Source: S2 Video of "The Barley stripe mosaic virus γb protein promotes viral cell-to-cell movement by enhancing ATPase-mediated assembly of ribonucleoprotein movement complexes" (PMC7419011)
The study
The authors work on Barley stripe mosaic virus (BSMV), a plant virus with three genomic RNAs, in leaves of Nicotiana benthamiana. They ask what the viral protein γb does during infection besides its known roles, using tagged proteins, confocal imaging and biochemistry.

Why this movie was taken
It is a time-lapse confocal recording of epidermal cells in upper leaves systemically infected with BSMV whose RNAγ carries target sites for two Pumilio RNA-binding proteins. About two weeks after the first inoculation these leaves were agroinfiltrated to express γb-mCherry (red) and the two Pumilio proteins, each fused to half of mCitrine; the halves give fluorescence when both bind RNAγ (presumably the green channel; yellow would be red and green overlap). Imaging was 3 days after this second infiltration. Single merged view, 512 by 512 pixels, 29 frames; no clock or scale bar is visible and the frame interval is not given.

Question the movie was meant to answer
Where are γb and viral RNAγ signals in the cells relative to each other, and how do they behave over time?

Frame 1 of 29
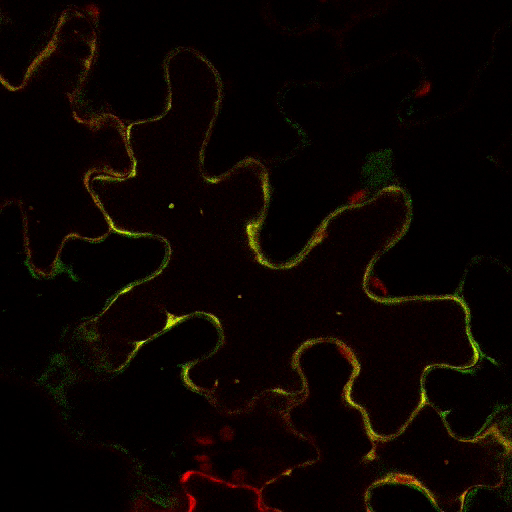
These are lobed, jigsaw-like pavement cells of the leaf epidermis, each with a large central vacuole that squeezes the cytoplasm into a thin layer against the wall. BSMV replicates at chloroplasts according to other work, which also finds γb recruited there by the viral replicase (PMC12221039), and it spreads through plasmodesmata in the shared walls. γb is known as a silencing suppressor that also supports replication; the experiment asks whether it accompanies viral RNA. γb-mCherry reports the protein, while the split-mCitrine Pumilio pair should light up where RNAγ brings the halves together.

At this moment both signals follow the cell periphery and overlap along much of the central cell's border, with thicker patches at some bends and junctions. That places protein and RNA in the same cortical layer, but cannot show binding, since a thin cytoplasm forces molecules together. A few small bodies carrying both signals lie inside the cell outline, probably granules in cytoplasmic strands crossing the vacuole. Expression varies, as expected after agroinfiltration: some strands and patches show mainly the RNA reporter, and one strong cell border shows almost only mCherry, so mCherry is not simply leaking into the RNA channel. The lens-shaped bodies along the cortex that appear only in the mCherry channel are probably chloroplasts, through γb, chlorophyll autofluorescence or both. Whether anything moves cannot yet be judged.

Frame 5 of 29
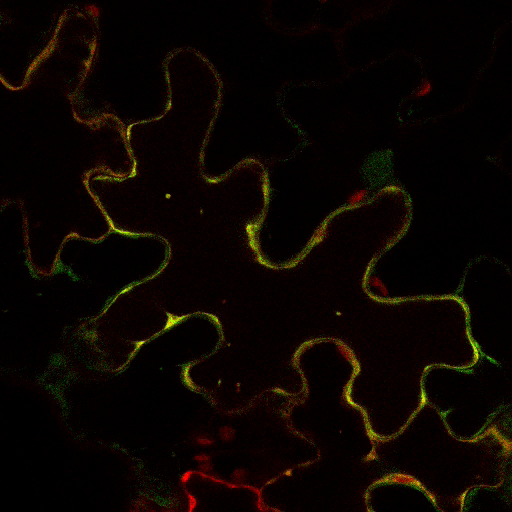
The cell's small bodies are mobile while the bulk of its cortical cytoplasm holds its pattern. The largest granule carrying both γb-mCherry and the RNAγ reporter shifts a short way toward the nearby lobe, then wavers back and forth, keeping both signals together throughout. Two other dual-signal granules barely move, so the whole leaf is not drifting. Another fades out early, while a small one appears beside the neighbouring wall bend and stays near it; faint, mostly mCherry specks come and go. These were probably carried through the thin optical section, so their loss need not mean disassembly.

Shared movement supports protein and RNA occupying the same body better than static overlap did, though it still does not prove binding. The wavering looks more like tethered or diffusive motion than a sustained run along actin, but the unknown frame interval could hide fast transport. My earlier placement in cytoplasmic strands remains a guess: no strands are visible, and granules loose in the vacuole are also possible.

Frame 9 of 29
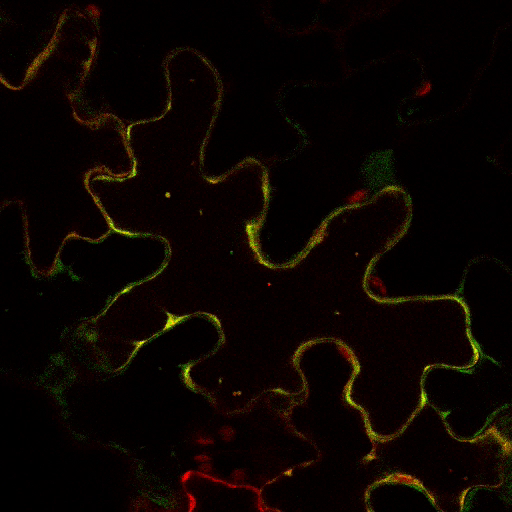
The cell's interior granules keep jostling locally while γb and RNAγ stay together in the cortex, whose pattern does not visibly change. The largest dual-signal granule nearly fades, then regains both signals close to where it was. This supports the earlier view that lost signal can mean leaving the optical section rather than disassembly.

Near the lower cortex, two small bodies seem to turn around each other: their pairing changes orientation, blurs into one spot, then separates again. They are probably attached or confined together, and the brief merging is not evidence of fusion. Another body drifts toward a neighbouring lobe, gaining RNA-reporter signal relative to mCherry, and is gone by the end.

A few specks now show essentially only γb-mCherry or only the RNA reporter. They may be particles lacking one partner, although fast movement between channel scans could also separate the signals. No granule makes a clear sustained run, so Brownian or tethered motion still fits better than motor-driven transport.

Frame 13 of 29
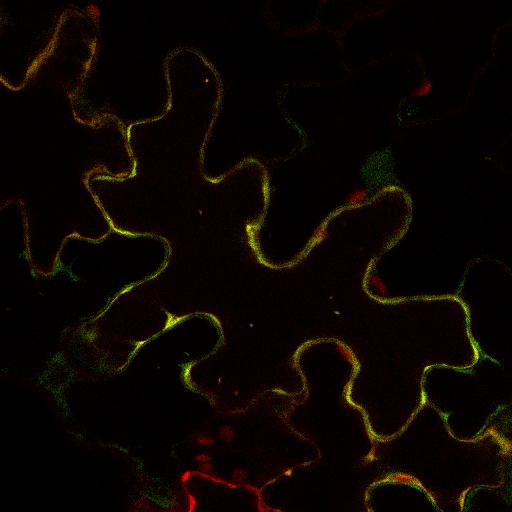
The cell appears to hold two populations of γb/RNAγ bodies, one anchored and one mobile. Two small dual-signal granules in the interior stay almost fixed throughout, so they are probably tethered to cytoplasm, since bodies loose in the vacuole should wander. The largest granule keeps both signals for two more frames, with the RNA reporter relatively stronger, then is gone and does not return by the end. The rotating pair near the lower cortex blurs, separates again, then is lost apart from one faint spot. Because the fixed granules and the cortex persist, a focus shift or general bleaching is unlikely; these bodies probably left the optical section, though disassembly remains possible.

An mCherry-rich speck appears beside one fixed granule and, if it is the same particle, steps away over the next two frames while the granule stays put. Another brightens in the upper lobe. Such brief, sparse appearances cannot distinguish diffusion from fast transport. γb and RNAγ remain together along the cortex, most of which does not change. The thick patch at the bend beside the lower cortex begins to thin at its lower end in both signals, a first hint that cortical cytoplasm there is shifting.

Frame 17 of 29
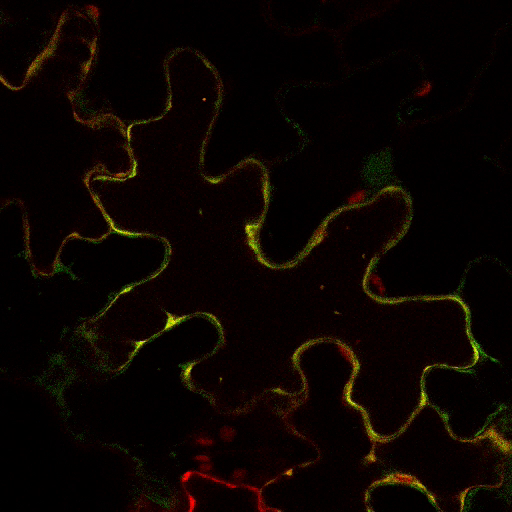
The cell still shows granules held in place and others wandering in and out of view, while its cortical cytoplasm begins to shift at one bend. There the thick patch beside the lower cortex thins clearly at its lower end, losing γb-mCherry and RNA reporter together by roughly a fifth to a third, while its upper part stays bright. The rest of the cortex changes little, so this is probably local movement of cytoplasm carrying both, not bleaching.

The two fixed interior granules hold position, and a third near the lower cortex also stays nearly put, keeping both signals throughout. Beside it, the faint spot briefly brightens into a two-lobed body with both signals, then fades. This is probably the rotating pair passing through the optical section again, which makes its earlier loss less likely to be break-up.

One mCherry-rich speck, if it is a single particle, lingers in the cell interior for three frames with short steps, then vanishes. In the upper lobe a similar speck disappears, reappears near its old place, and then shifts toward the cell body. Several dual-signal bodies flash up for a single frame, so they cannot be linked into tracks. Such short, irregular displacements fit diffusion or cytoplasmic jostling better than directed transport. mCherry-rich specks suggest that γb need not always travel with detectable RNAγ, though weak reporter signal or autofluorescence could explain some.

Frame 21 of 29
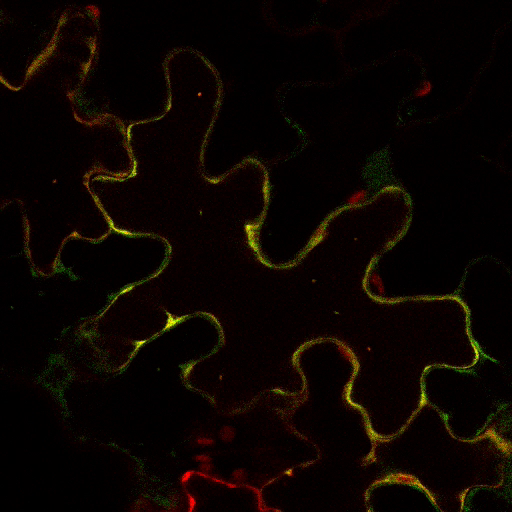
The cell's cortical cytoplasm keeps rearranging at the lower bend while its γb bodies remain either anchored or jittering within small territories. The lower half of the thick cortical patch drains further, losing about a quarter of its γb-mCherry and more than a third of its RNA reporter, and the patch also dims overall. Protein and RNA still occupy the same layer, so local flow carrying both, partly out of the section, remains the likeliest reading.

The three near-fixed dual-signal granules are slightly elongated and hold their tilt as well as nearly their position, which supports tethering, since a free particle should also turn. The one near the lower cortex looks mCherry-richer at the end, but a single frame cannot show that it lost RNA.

A mobile dual-signal granule in the cell centre sits still, is lost for a frame, then probably returns slightly displaced with both signals. Another near the right-hand lobes, if it is one particle, shifts the same way for two steps, then turns aside and dims. The upper-lobe speck wavers toward the wall and back. Such short, reversing steps still favour diffusion or local jostling over a motor-driven run.

An mCherry-rich speck beside a chloroplast-like body disappears and one with some RNA reporter appears nearby, so apparent γb-only particles may sometimes carry RNAγ too weak to detect.

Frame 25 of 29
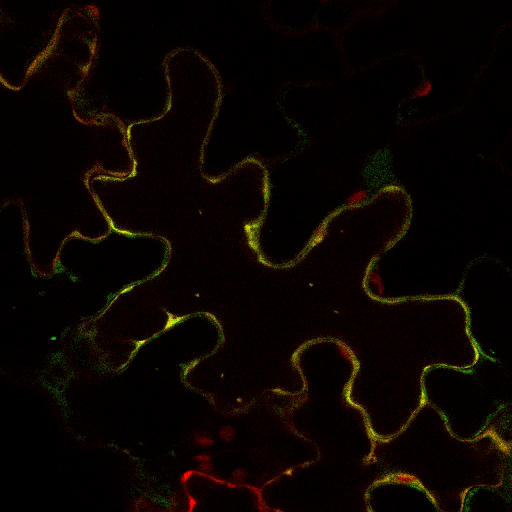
The cell's γb and RNAγ continue to shift together within the cortex at the lower bend, where the thick patch now extends up toward the neck of the bend as its former lower end stays thin. Both signals rise at the neck by a quarter to a third, as expected if cytoplasm carrying both creeps around the bend. The rest of the cortex holds its broad pattern, and nothing suggests assembly or break-up of bodies.

The three near-fixed granules stay close to their places, and the one near the lower cortex again shows both signals, so its mCherry-rich look was probably a fluctuation rather than loss of RNA.

The upper-lobe body steps toward the cell body, stays there for a frame, then disappears. It shows some RNA reporter, especially when dimmer, so calling it an mCherry-rich speck probably understated its RNA. An mCherry-rich speck near the right-hand lobes makes small steps and is also lost. The central granule fades, then one with both signals reappears close by, as expected if it drifts through the optical section.

A dual-signal body, two-lobed when first seen, appears beside the lower cortex where the rotating pair used to be and stays for three frames. It is probably the same pair back in the section. A bright spot with only RNA reporter appears in a neighbouring cell in the last frame; one frame cannot show that it lacks γb.

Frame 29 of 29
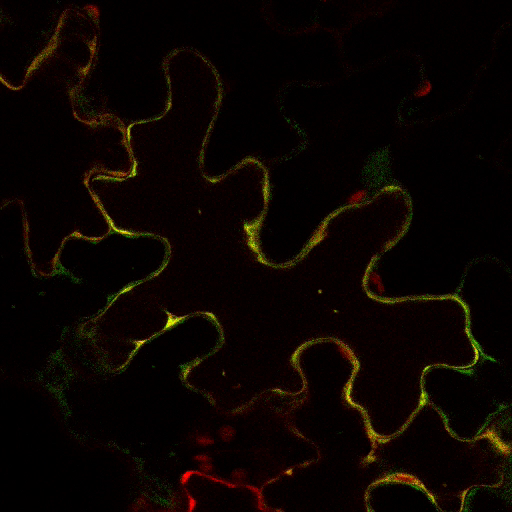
The cell ends with γb and RNAγ still sharing the cortex, and with anchored and wandering bodies inside. The thick cortical patch now lies higher around the lower bend than at the start, in both signals, and little further thinning occurs below. Two interior granules have kept their places, whereas the one near the lower cortex has crept more than its own length since the first frame, in broadly the same direction as the patch. All three keep both signals, so neither bleaching nor focus drift explains the losses nearby.

The central granule is nearly undetectable for two frames, then one with both signals reappears close by and steps slightly sideways, again fitting excursions through the optical section.

The body beside the lower cortex lengthens into two lobes, turns, and then leaves only a faint, mostly mCherry trace. Its lobes and turning match the earlier rotating pair, so it is probably the same joined pair tumbling in and out of the section, which makes break-up an unnecessary explanation. The neighbouring cell's RNA-reporter spot is gone within one frame.

Overall, repeated co-movement supports γb and RNAγ occupying the same small bodies. It does not show direct binding, and no sustained run indicates motor transport, though the unknown frame interval could hide one.

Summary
In these pavement cells, BSMV γb and viral RNAγ share the thin cytoplasm between wall and vacuole, and some of both also occurs in small interior bodies. Throughout frames 1–29, γb-mCherry and the split-mCitrine RNA reporter overlap along the central cell's cortex. Its broad pattern and total signal barely change, but one thick patch at the bend beside the lower cortex is slowly displaced: its lower end loses more than half of both signals between frames 1 and 25 while both rise at the neck of the bend. The frame interval is unknown, so no speeds can be given.

The interior bodies behave in two ways. Three dual-signal granules stay in or near their places from start to end, probably tethered to cytoplasm. Others wander: the largest steps back and forth with both signals and is gone from frame 12. A two-lobed pair near the lower cortex turns about itself in frames 5–11, is seen again at frame 14, and a similar two-lobed body occupies the same territory in frames 23–28, probably the same pair returning. Other bodies come and go in the upper lobe and cell centre, and a central one is present at frame 29. Because near-fixed granules persist, losses probably reflect departure from the optical section, although break-up is possible. I saw no clear assembly or sustained run.

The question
The movie answers partly. γb and RNAγ signals overlap in the cortex throughout, but thin cytoplasm would force overlap there. The bodies are better evidence: the largest carries both signals while changing position (frames 1–11), and the near-fixed three carry both at frames 1 and 29. mCherry leaking into the RNA channel does not explain this, because a strong mCherry border shows almost no RNA-reporter signal. Colocalization is incomplete, since some specks, strands and that border show mainly one signal. Over time, both shift together in one stretch of cortex, and the bodies are either nearly fixed or make short, irregular movements. In the paper's other movie a γb-GFP granule slides steadily along a strand for many frames; nothing comparable is seen here, but the focal plane and timing may differ. Direct binding, the need for γb in RNA movement, motor transport and passage through plasmodesmata are not shown. No control with unfused mCherry, untagged RNAγ or uninfiltrated tissue appears here.

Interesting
First, a cortical patch and the granule beside it creep in broadly the same direction. The granule moves about 12 pixels in 28 frames, while the other two near-fixed granules move about 2 and 4 and the whole field only about 0.2. Slow local flow of cytoplasm could carry both. I am confident of the creep, not its cause. Timed z-stacks with actin and tonoplast markers, plus latrunculin, would test it.

Second, one lower cell border shows almost only γb-mCherry, while some neighbouring strands show mainly RNA reporter. That cell may lack virus or a Pumilio half. The difference is clear, its cause is not; RNAγ in situ hybridization and a constitutive expression marker would separate these.

Third, the central cell's vacuole region holds a faint haze in the mCherry channel that drops sharply across its border into dimmer neighbours, so sideways blur from the cortex is unlikely. Almost no RNA reporter accompanies it, though a display cut-off could hide a dim one. γb-mCherry might be delivered there for degradation, where mCherry would outlast acid-sensitive mCitrine. Light from the cell's own cytoplasm above or below, or autofluorescence, could also explain it. Uninfiltrated controls, a tonoplast marker and autophagy inhibition would help.

